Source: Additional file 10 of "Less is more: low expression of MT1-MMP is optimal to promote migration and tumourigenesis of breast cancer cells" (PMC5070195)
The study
The authors made human MCF-7 breast cancer cell lines that stably express different amounts of MT1-MMP, a membrane-bound protease that can cut extracellular matrix, and compared their behaviour in 2D culture, 3D culture and chicken embryos. Parental MCF-7 cells are considered MT1-MMP deficient.

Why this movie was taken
It is one of four matching movies of 3D culture (parental, C1, C2, C3). By file number and caption order this is line C1, which has the highest MT1-MMP expression of the three stable lines; the frames carry no cell-line label. Cells were embedded in 50 % Matrigel and filmed at 20x between days 2 and 5 of culture, at 37 °C and 5 % CO2. Single panel, transmitted light, no fluorescent marker; the orange tint reports nothing. Z-stacks (100 µm, 5 µm steps) were taken every 30 min for 72 h, and the clearest focal planes were chosen for the movie, so focus may shift. The printed clock runs from 00:00 to 72:00 (hours:minutes). Scale bar 100 µm.

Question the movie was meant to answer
How do the colonies and their immediate surroundings look and change, if at all, over three days in 3D culture?

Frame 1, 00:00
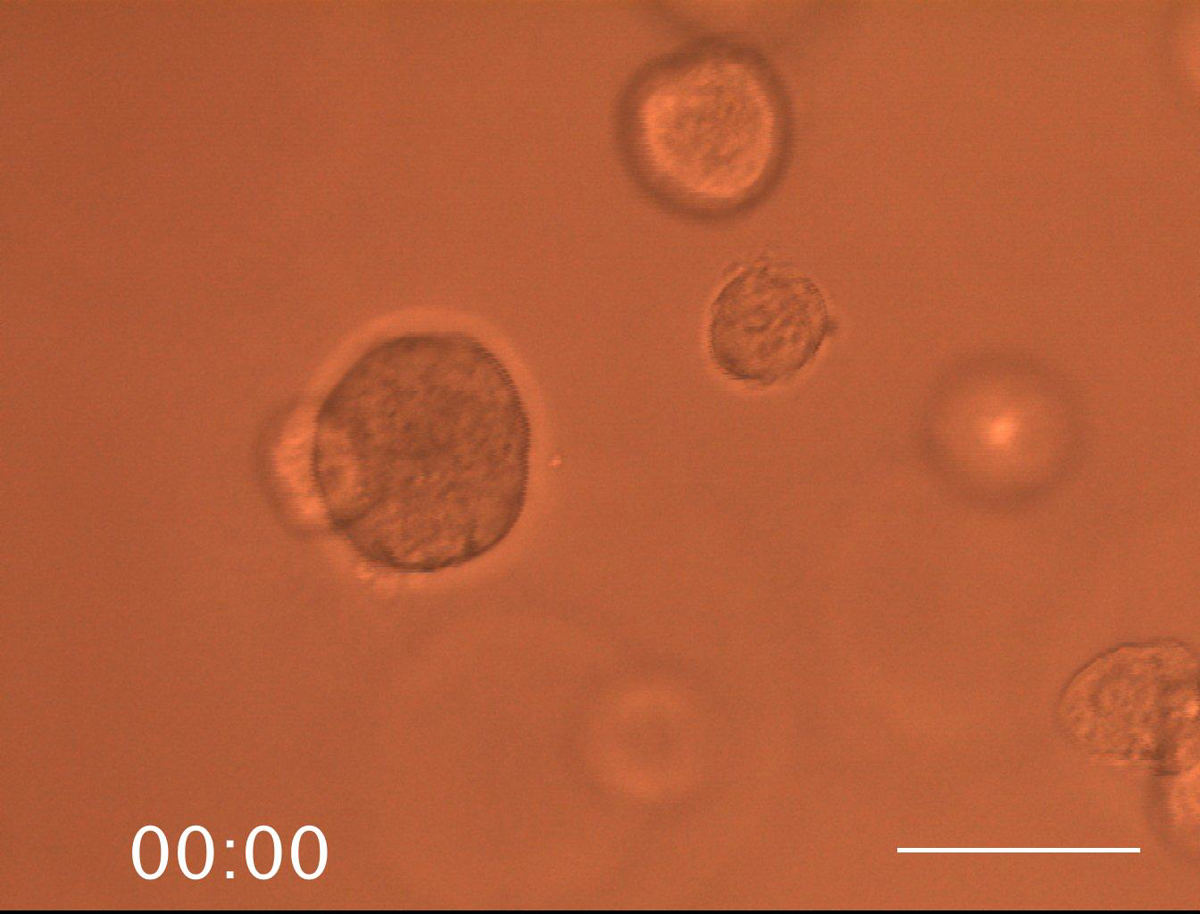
MCF-7 cells are luminal breast cancer cells that keep E-cadherin junctions, so in a soft basement-membrane gel (Matrigel, mainly laminin and collagen IV) they normally proliferate as cohesive, rounded clusters, with cortical tension and adhesion smoothing the outer surface. Parental cells have little MT1-MMP. This line, by file order the highest expresser, should carry the protease on its plasma membrane, where it can cleave pericellular matrix and, as known from other cells, activate proMMP-2. The experiment asks whether that added activity changes how colonies grow, hold together or invade, and whether it alters the gel beside them.

At two days of culture, the cells are in compact, separate colonies. The largest, roughly 90–100 µm across, has a smooth, sharply bounded margin and individual cells that are hard to distinguish, suggesting tight packing; a second cluster overlaps its side at another depth. A smaller neighbour, about 50 µm wide, has a rougher edge with tiny protrusions or blebs, but no cell has clearly left it. Such large colonies probably began as aggregates, since two days of division from one cell could hardly produce them. The surrounding gel looks featureless, with no visible tracks or cavities, although unlabelled transmitted light would miss molecular-scale proteolysis. The pale rim around the large colony is probably optical.

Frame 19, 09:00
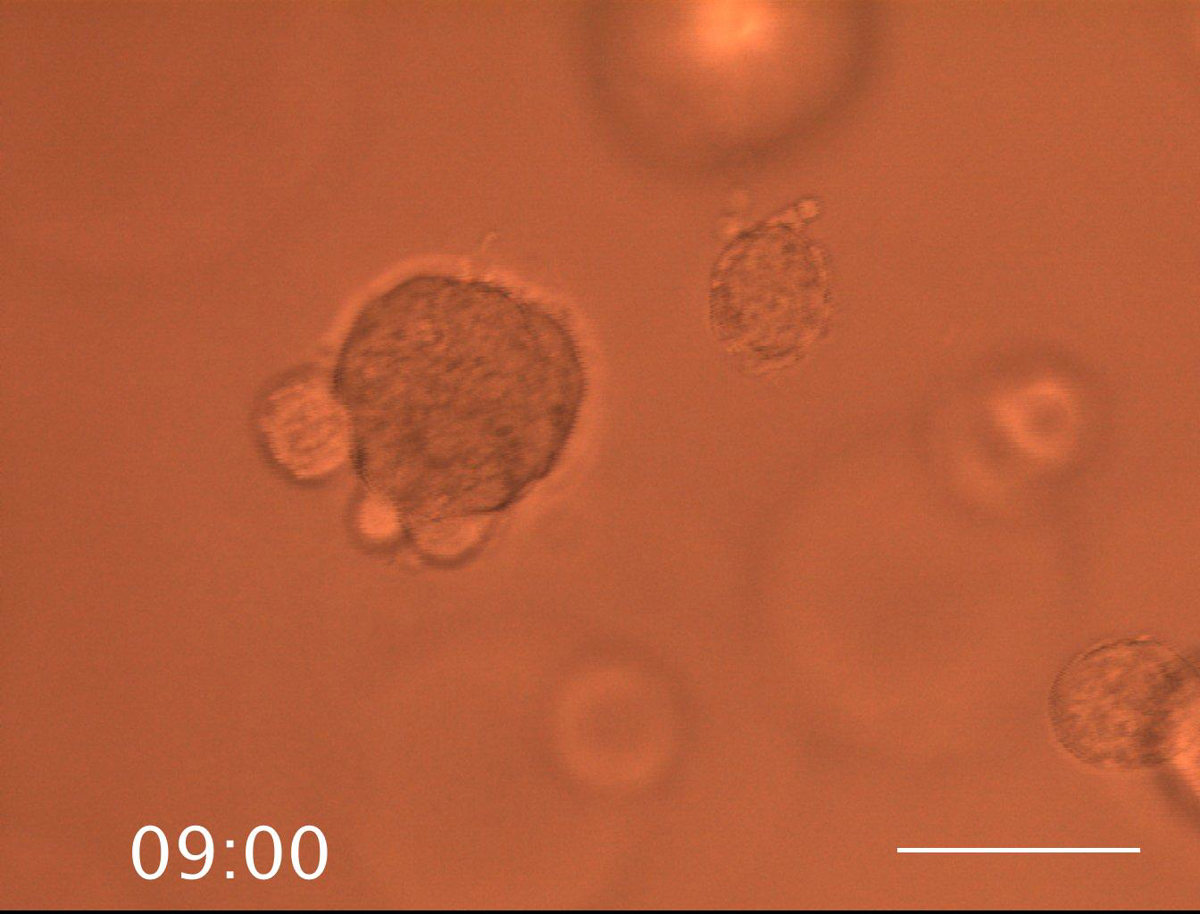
The large colony stays cohesive, but its surface is becoming less even and its cells are probably rearranging. A rounded lobe appears along its lower margin by 04:30 and is more prominent at 07:30. By 09:00 several bulges are visible there, while tiny blebs or short protrusions, including one thin process, roughen the opposite edge. Locally weaker adhesion or tension could let cells bulge, but rotation bringing attached cells into profile would look similar. The neighbouring cluster first overlaps the colony more fully, then lies beside it as a distinct, roughly 35 µm body, so this is not clear evidence of budding.

The main colony broadens only slightly, which growth, turning or focus could explain. It also travels about 25–30 µm, away from the bulging margin, so these bulges do not lead its movement. The smaller colony moves about 17 µm in roughly the same direction, while the colony at the field edge hardly shifts. Such unequal displacement argues against uniform stage drift, but cell traction and local gel flow remain possible. The smaller colony now carries small rounded bodies at one edge, possibly blebs or shed material. The gel still shows no visible track or cavity, so MT1-MMP-driven invasion is not established.

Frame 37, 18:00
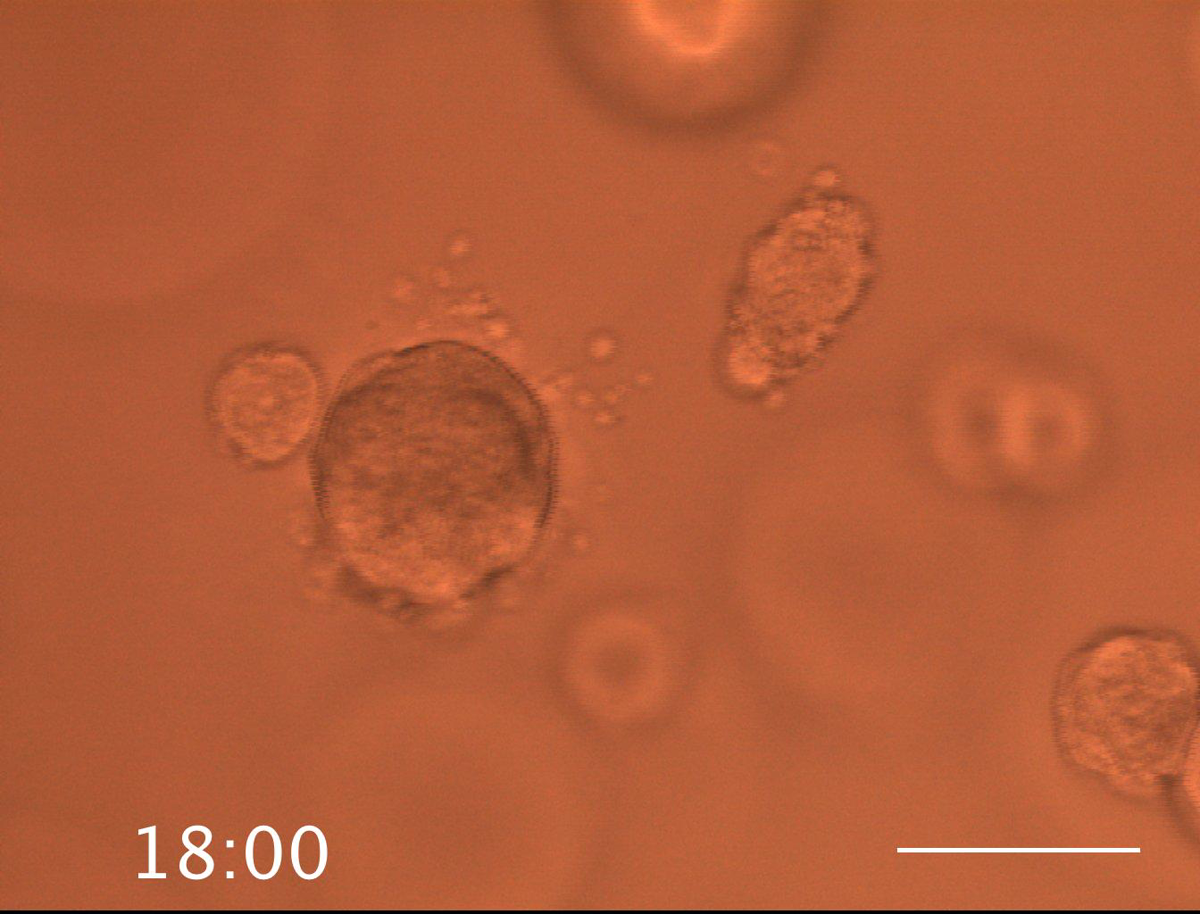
The large colony has reversed course, moving as a cohesive unit while its cells keep remodelling its front. Having travelled away from its bulging margin until about 09:00, it now moves roughly 30 µm back toward that side, mostly between 13:30 and 16:00, and ends only about 10 µm from where it began. This is a back-and-forth excursion, not sustained migration. The colony near the field edge barely shifts, so uniform stage drift cannot explain it. Fragments that collect along its opposite edge stay behind in the gel, or even drift slightly outward, as that margin withdraws, so the colony is moving relative to its matrix. They may be shed blebs, torn membrane or apoptotic debris.

The separate bulges give way to a broad cap by 10:30–12:00, then to a tapered tip led by a rounded lobe at 16:30. By 18:00 the tip is gone from view, probably drawn back in, though turning could hide it. The smaller colony also changes shape, rounding at 13:30, then becoming elongated with a terminal bulge. Such reversible shapes suggest active contractility and protrusion rather than growth, as the main colony hardly enlarges. MT1-MMP could loosen the gel ahead, but no cleared path is visible.

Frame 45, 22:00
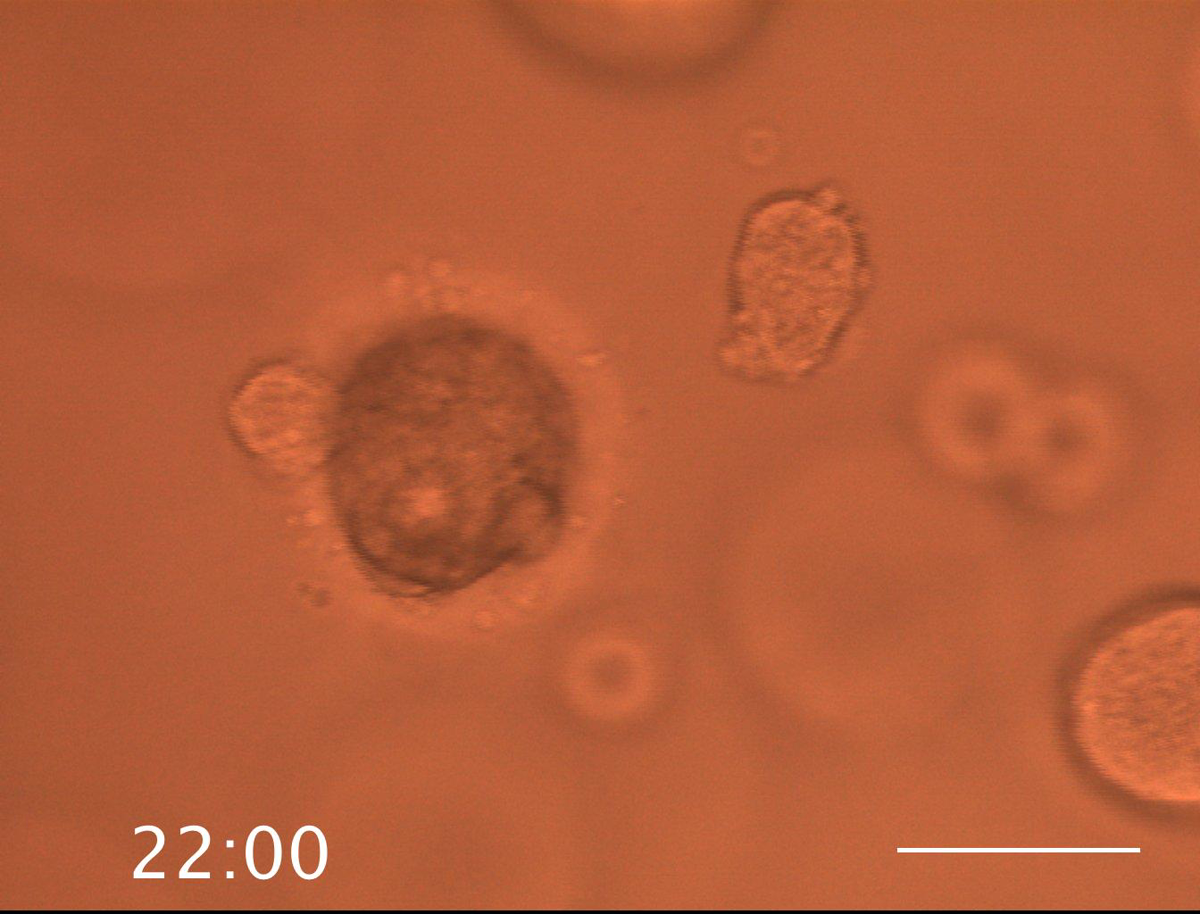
The large colony has stopped making clear headway, while two colonies at the field edge appear to fuse. The large one stays cohesive and about 100 µm wide, and its net displacement, about 10 µm, is no larger than its frame-to-frame wobble, so its earlier travel was episodic. Its surface keeps remodelling: a small bulge rises from the former front at 20:00 and subsides, then a notch beside a rounded lobe appears by 22:00, probably cells rearranging or the colony turning. Debris now surrounds it on most sides. The broad halo is mostly a focus effect.

At the field edge, one colony pushes out a lobe about 30 µm wide at 19:00 and draws it in by 20:00. The groove between it and its larger neighbour then becomes shallow from 20:30, and by 21:30 one smooth outline remains. Fusion is the likeliest reading: spheroids in contact are known to merge and round up, often likened to coalescing droplets (PMC7387529). Most of the pair lies outside the field, so one colony sliding over the other is not excluded.

The smaller free colony extends cell-sized lobes and a pointed process, becomes compact at 19:30, bulges again at 20:00 and smooths by 21:30. These reversals within an hour favour contractility over growth. No cell escapes, and the gel shows no track.

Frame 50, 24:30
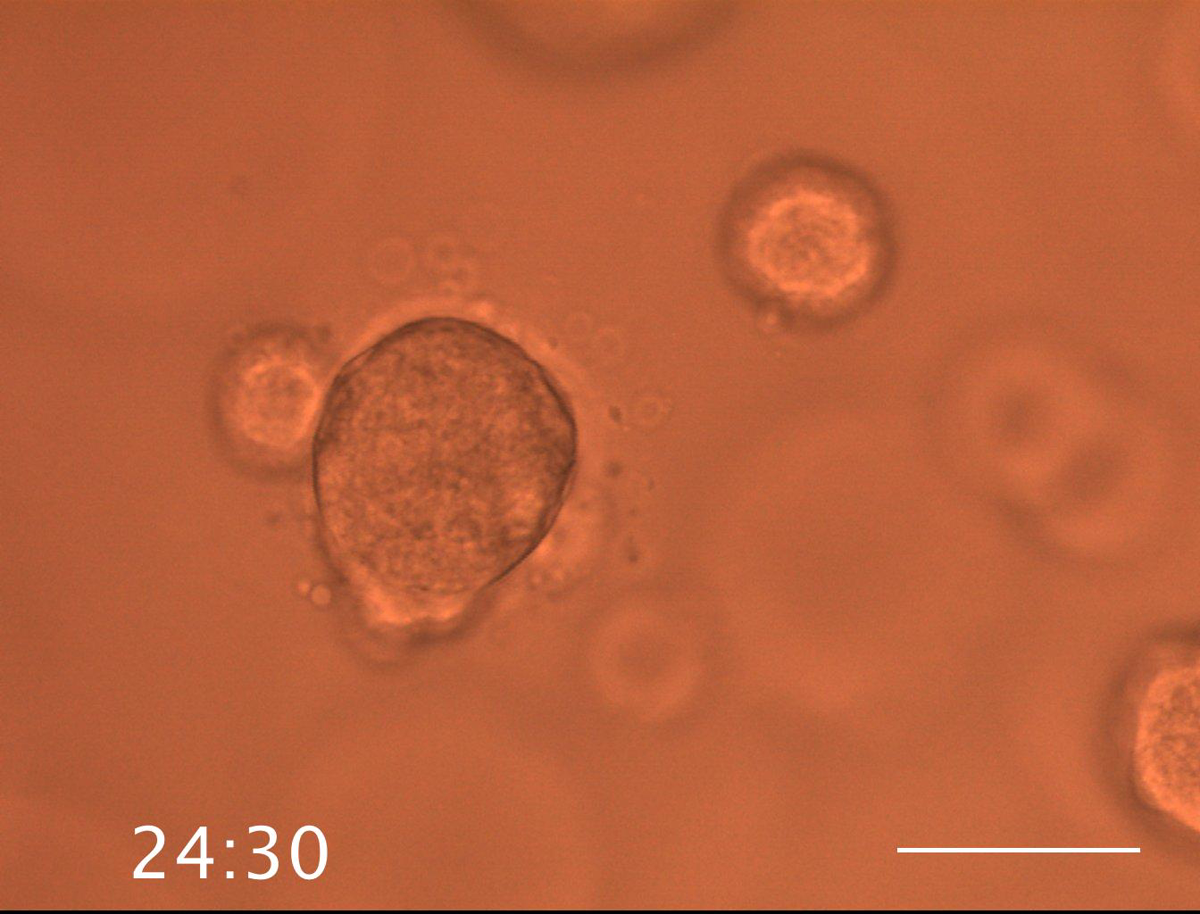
The large colony stays cohesive and makes no clear headway, but cells at its former front are pushing outward again. The notched flank gives rise to a rounded lobe that projects further between 22:30 and 23:30. From 24:00 a second, broader bulge caps the lower end, and by 24:30 the body tapers toward it, consistent with renewed local protrusion or cell rearrangement. A focal-plane jump after 23:30 sharpened the colony's outline and may have revealed an existing bulge, so its sudden appearance does not date its formation.

The smaller free colony draws in its lobes and becomes compact and angular by 23:30, before that jump, supporting contractility and junctional tightening; its later round outline is less reliable. The field-edge colony shifts outward, but movement, shape change and altered focus cannot be separated. Debris persists around the large colony, no cell has clearly detached, and no track is visible in the gel.

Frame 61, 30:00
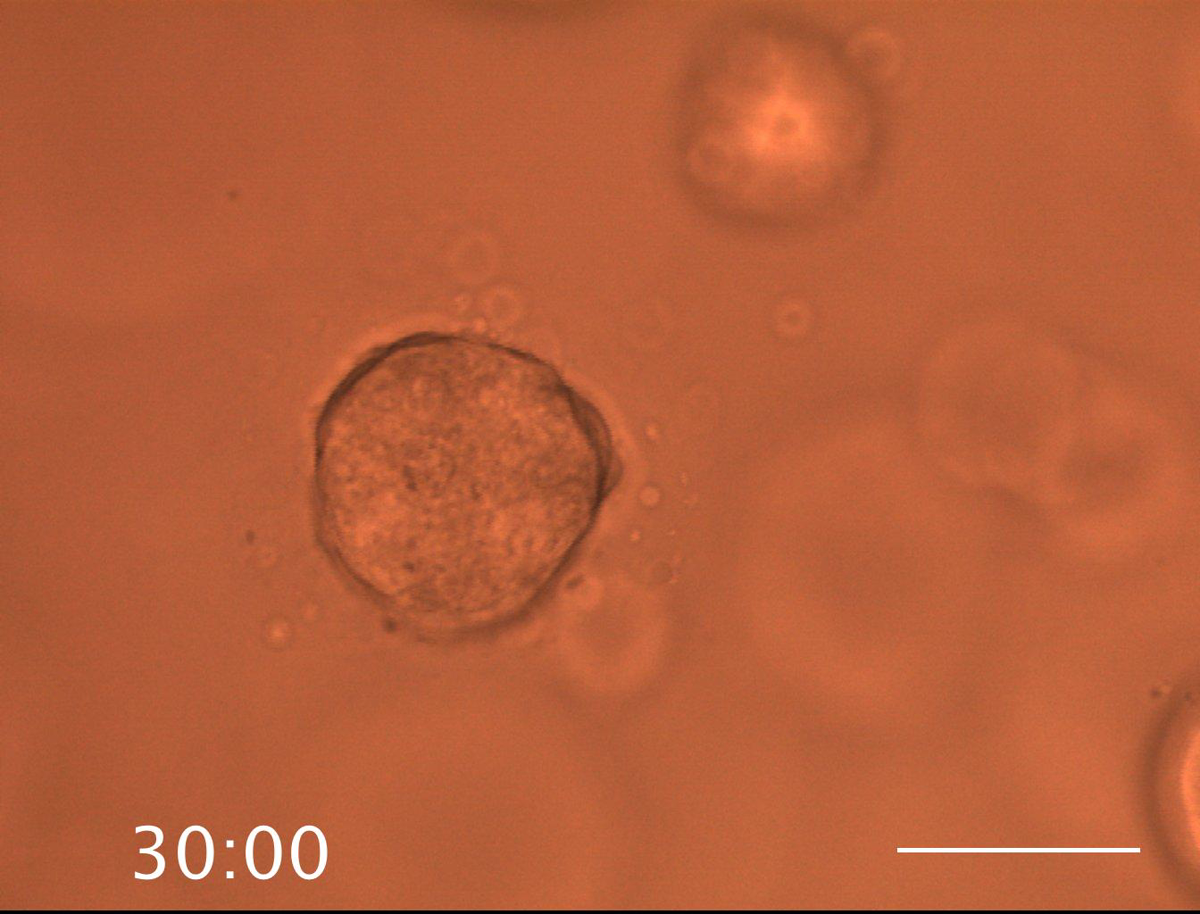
The large colony takes in its neighbouring cluster and rounds up, while the smaller free colony travels away. At 24:30 the adjoining cluster, about 40 µm wide, still has its own outline. By 27:00 it joins the large colony through a wide neck under one continuous margin, at 27:30 only a low bump is left, and by 28:00 the margin is smooth. Fusion through cell–cell adhesion is the likeliest explanation, as no separate body remains on that side, although the cluster is slightly out of focus and could have slipped to another depth. A cluster this size would add only about 5 % to the volume, so the widening to about 120 µm owes more to rounding, growth or focus.

The smaller colony moves steadily away, about 50 µm in 5.5 h. A small body at its trailing edge at 24:30 stays almost fixed in the gel as the colony leaves, as does a distant speck, arguing for active collective movement over drift. Its blurring probably reflects a change in depth. MT1-MMP could ease passage, but no track is visible.

The large colony's tapered tip is absorbed by 26:30, while cells along other flanks form low caps. At 29:00 a cell-sized knob protrudes beside one cap, then is flattened or drawn back by 30:00. No cell clearly escapes.

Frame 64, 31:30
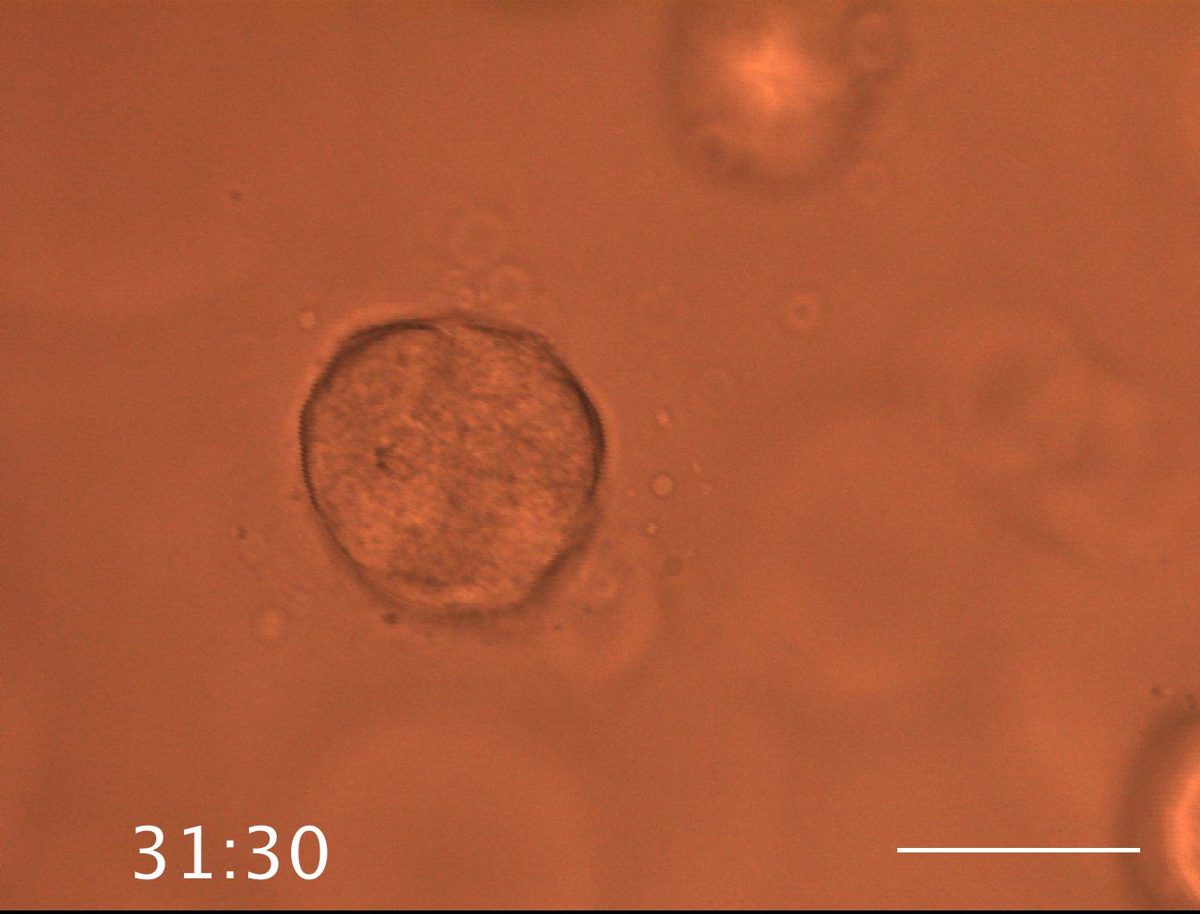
The large colony is smoothing its surface, as cohesive epithelial clusters do when adhesion and cortical tension pull bulging cells back into a round outline. The pointed cap on the flank flattens by 30:30, thins to a narrow crescent by 31:00 and merges into an almost even margin by 31:30. Overall width stays near 120–125 µm, so the cap was probably reabsorbed without growth, though turning could also take it out of profile. A dark mark inside shifts several micrometres relative to the outline, which hints at rotation or internal rearrangement.

The smaller colony keeps travelling away, about 20 µm in 1.5 h, slightly faster than before. Small bodies beside it move much less, so it is still passing through the gel rather than being carried with it. Its blur hides any leading protrusions. The cluster that joined the large colony has not reappeared on any flank, which supports fusion. The defocused ring against the lower flank is a different body, already present near there at 00:00 and visible together with the cluster before it merged. No cell escapes, and no track is visible.

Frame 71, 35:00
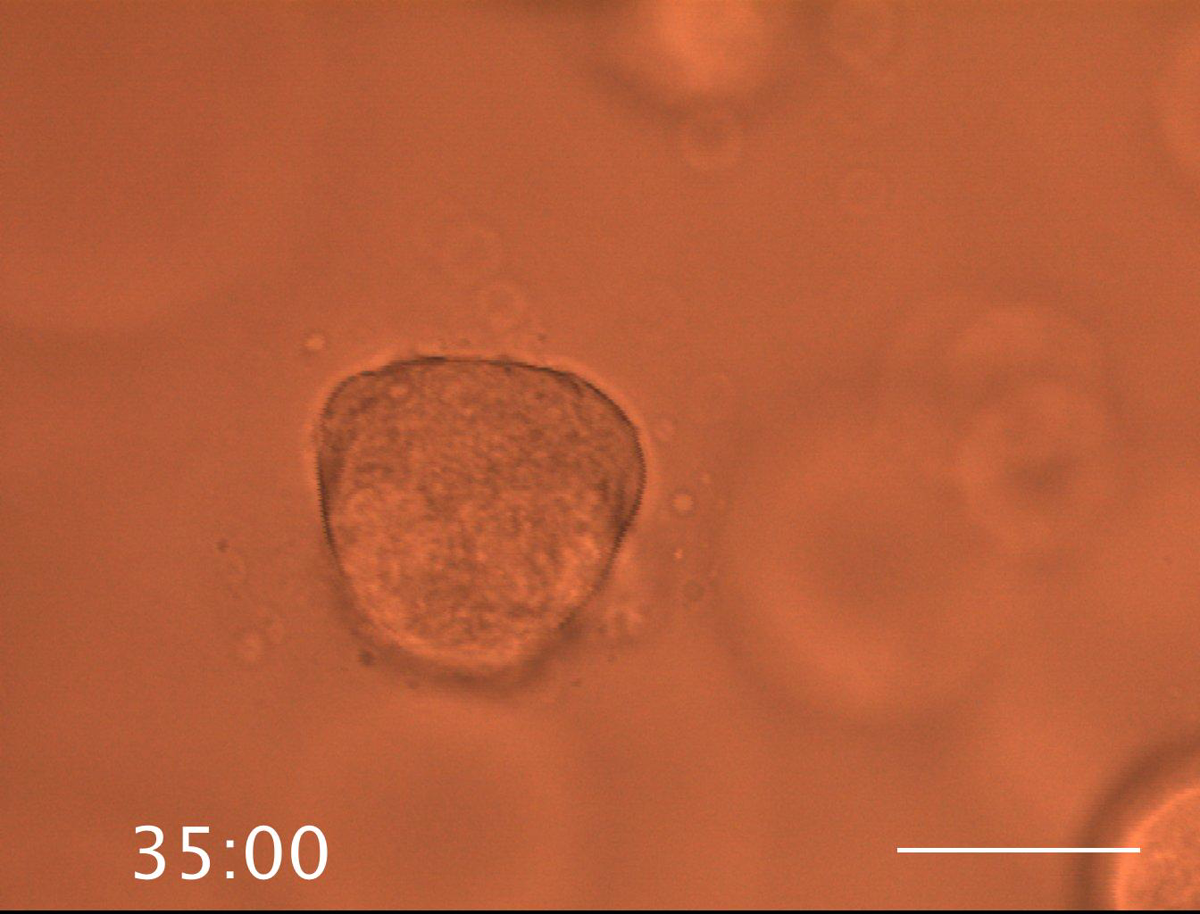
The large colony completes its rounding, then enlarges while its cells redistribute and break that symmetry. By 32:30 its margin is almost circular, as strong cell–cell adhesion and cortical tension would produce. From 33:00 a shoulder forms on one flank, and by 34:00 the upper side has flattened between two shoulders. By 35:00 the colony is about 133 µm across and tapers toward its lower end. Uneven contractility or cell flow inside the cluster could do this, though rotation and the blurred lower margin also affect the outline. Its mean diameter rises from about 123 to 133 µm, roughly a quarter more volume in 3.5 h if it stays spherical, which is quick for division alone. Flattening, swelling or a different focal plane may contribute. Small bodies on opposite flanks move about 17 µm further apart, so the colony is probably pushing the soft gel aside.

A small body at the lower flank looks clearer and granular at 34:00–34:30, then fades. It is the ring-like body that has lain there since the start, probably a small cell cluster or dying cells now passing through focus. The smaller colony keeps travelling, about 35 µm in 3.5 h, and is partly out of view, while bodies near its former flank hardly move. No cell escapes, and no track is visible.

